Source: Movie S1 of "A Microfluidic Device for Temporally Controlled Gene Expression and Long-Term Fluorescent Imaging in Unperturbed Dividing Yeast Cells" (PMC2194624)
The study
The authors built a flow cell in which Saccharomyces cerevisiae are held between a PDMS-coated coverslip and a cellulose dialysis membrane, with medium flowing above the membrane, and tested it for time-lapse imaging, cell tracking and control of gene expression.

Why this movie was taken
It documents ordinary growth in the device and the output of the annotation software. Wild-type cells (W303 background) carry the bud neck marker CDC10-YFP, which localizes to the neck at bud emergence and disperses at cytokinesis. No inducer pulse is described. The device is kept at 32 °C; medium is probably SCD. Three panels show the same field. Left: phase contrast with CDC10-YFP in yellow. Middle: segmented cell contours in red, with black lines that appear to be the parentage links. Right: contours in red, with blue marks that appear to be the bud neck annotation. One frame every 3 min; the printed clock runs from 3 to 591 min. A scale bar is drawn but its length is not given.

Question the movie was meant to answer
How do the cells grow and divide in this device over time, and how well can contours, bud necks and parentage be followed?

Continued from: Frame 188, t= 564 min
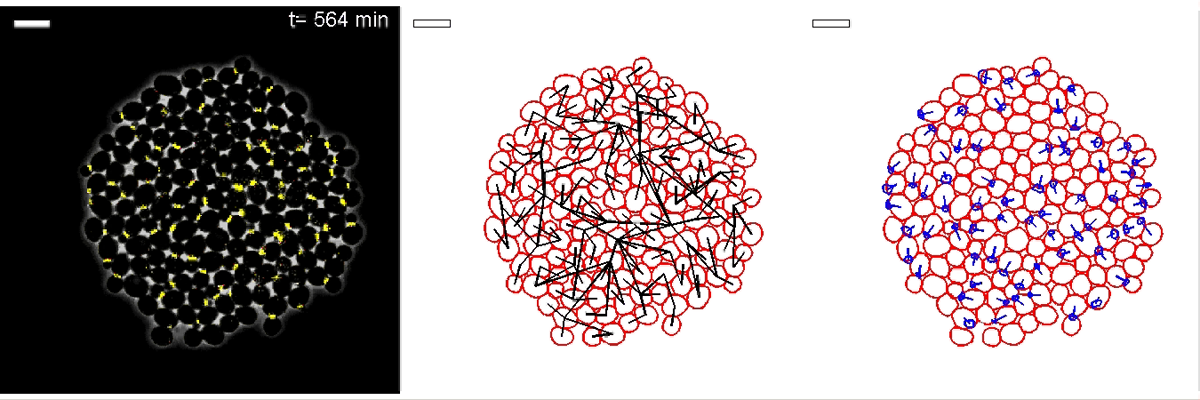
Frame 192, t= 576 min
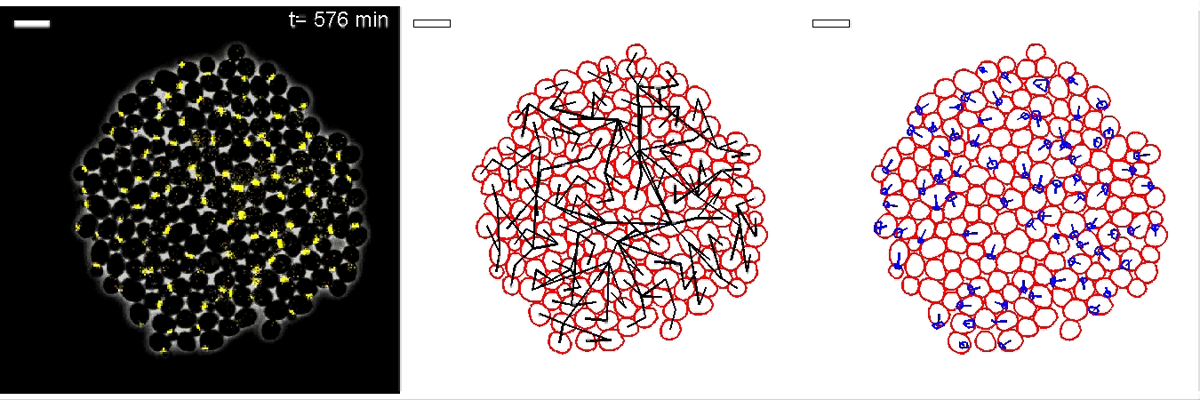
Cells in the upper left are assembling new necks faster than they lose them, adding to a region where several older necks had persisted. Annotated sites there rise from about 15-16 at 558-570 min to about 21 by 576; some CDC10-YFP appears first as diffuse speckles at 567-570 and is compact by 573-576. The speckles may be septin gathering before rings form, but similar speckles elsewhere could be background. Crowding prevents me from assigning each new site to a mother or newborn, so a common re-entry by relatives is possible but not shown.

The top bud shows the other end of the cycle. Its neck fades at 567 and is clear by 570; septin had appeared at 510-513, so it lasted about 54-60 min, again within the founder's range. The large upper right rim cell, unmarked at 564, gains a faint site by 570 that is compact by 573, within about 15 min of losing her previous neck, as quick as the founder's early turnarounds. Bottom cells also acquire marks from 570. Area rises about 1.1-fold, so growth has not visibly slowed.

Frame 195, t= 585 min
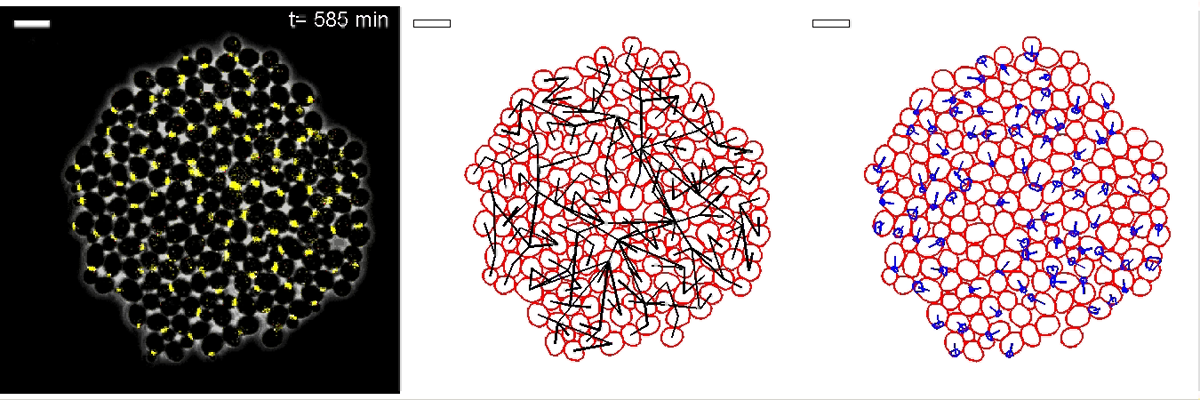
The new upper left necks are holding beside older ones, while one neck at the upper right rim is probably ending its cycle. In the upper left, most of the compact CDC10-YFP sites that formed by 576 min persist through 585, as expected of stable septin rings and not transient background. Near the upper right rim, a neck still annotated at 582 has lost its annotation and most of its signal by 585, while its neighbours keep theirs; septin disassembly is likely, but a single frame cannot establish it.

At the top, the pair whose neck had cleared by 570 gains a site at their junction at 579 that persists, a gap of about 9-12 min. Crowding leaves unclear whether mother or daughter assembled it. A lower right rim cell with only scattered signal at 576 has an annotated site from 579, which suggests that some speckles do precede septin assembly. The bottom cells keep their marks without clearly outlined buds. Expansion is slight, compatible with 80 min doubling.

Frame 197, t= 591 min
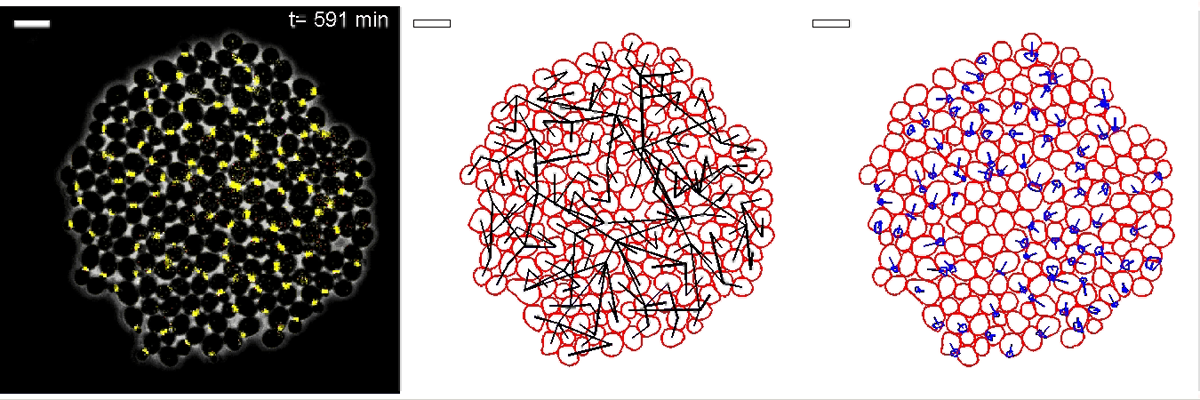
The colony ends the film still cycling: some cells hold young necks, others have just cleared theirs, and buds are still growing. On the upper right rim, the neck that had lost its mark at 585 min is not annotated again by 591, which strengthens the case for septin disassembly, while several nearby necks persist. The upper left cluster and the site at the top mostly keep their CDC10-YFP. At the lower right, a bud whose mother's septin has been annotated since 558 gains its own contour at 591, about 33 min later; beside it, a smaller bud visible from 585 behind a second, marked neck is still merged with its mother. A third pair there, which divided around 570-573, has an annotated site at the junction again by 588. A pear-shaped lower left cell with septin inside her outline probably carries a bud not yet separated by the software.

One budded pair has become roughly 190 outlined bodies, averaging about 90 min per doubling, close to the local estimates. Confinement has therefore not visibly stopped growth, though interior parentage remains harder to verify than rim parentage.

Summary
Each yeast cell builds a septin collar, marked by CDC10-YFP, where it will bud. It grows the bud through that neck, then disassembles the collar around cytokinesis. One budded pair at 3 min lost its first neck between 27 and 30 min. The founder placed new septin at 42-45 min, while her first daughter waited until 87-90 min. Collars that could be timed lasted roughly 45-70 min, early and late alike. Late rim buds gained their own contours 12-39 min after septin appeared, most often 24-33 min. The colony held six cells at 234 min and eleven septin-marked cells at 309 min, then packed into a single-layered disc. Divisions lost any common phase, and from about 441 min the regions richest in septin shifted around the colony. By 591 min there were roughly 190 outlined bodies, an average doubling near 90 min, with area growth after 309 min nearer 80 min. Confinement did not visibly slow proliferation.

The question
The movie answers the growth question clearly and the tracking question partly. Cells keep budding for almost ten hours, in the interior as well as at the rim (3, 309, 492, 552 and 591 min). Contours follow nearly every body throughout. Small buds are outlined late, sometimes more than 30 min after septin, so septin usually announces a bud first. Neck annotation is reliable for sparse or rim cells and held through a colony-wide dimming at 564 min, but speckles and crowding make interior marks ambiguous (552, 591 min). Parentage can be checked by eye early; by 492 min overlapping links cannot. No manual scoring is shown, so error rates remain unknown.

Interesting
First, mother and daughter differed in the unbudded wait (12-18 versus 57-63 min) but had similar septin lifetimes (both 66-72 min). The two smallest newborns waited longest (57-63 and about 45-54 min) and three larger ones 27-42 min. This fits size control in G1. Other work finds that daughters also carry a size-independent, Ace2- and Ash1-dependent delay [PMC2756959], which this film cannot separate. I am fairly confident of the pattern, though few cells were timed. Measuring birth volume against time to septin across all tracks, with a Whi5 reporter and *ace2* cells, would test it.

Second, early first-time budders usually budded away from their birth site, but only some used the opposite pole; others, including the first granddaughter, budded from the flank. A diploid or a *bud4* haploid could explain the lack of an axial pattern; I am moderately sure of the pattern, not the cause. Ploidy measurement, *BUD4* sequencing and bud-scar staining would separate them.

Third, septin-rich regions moved: the lower right was densest at 441 min, the left by 471, and the lower right filled again by about 498. Staggered family timing seems likelier than a fixed nutrient gradient, but interior kinship is uncertain. Comparing phase similarity with relatedness and distance, and varying medium flow, would test this.

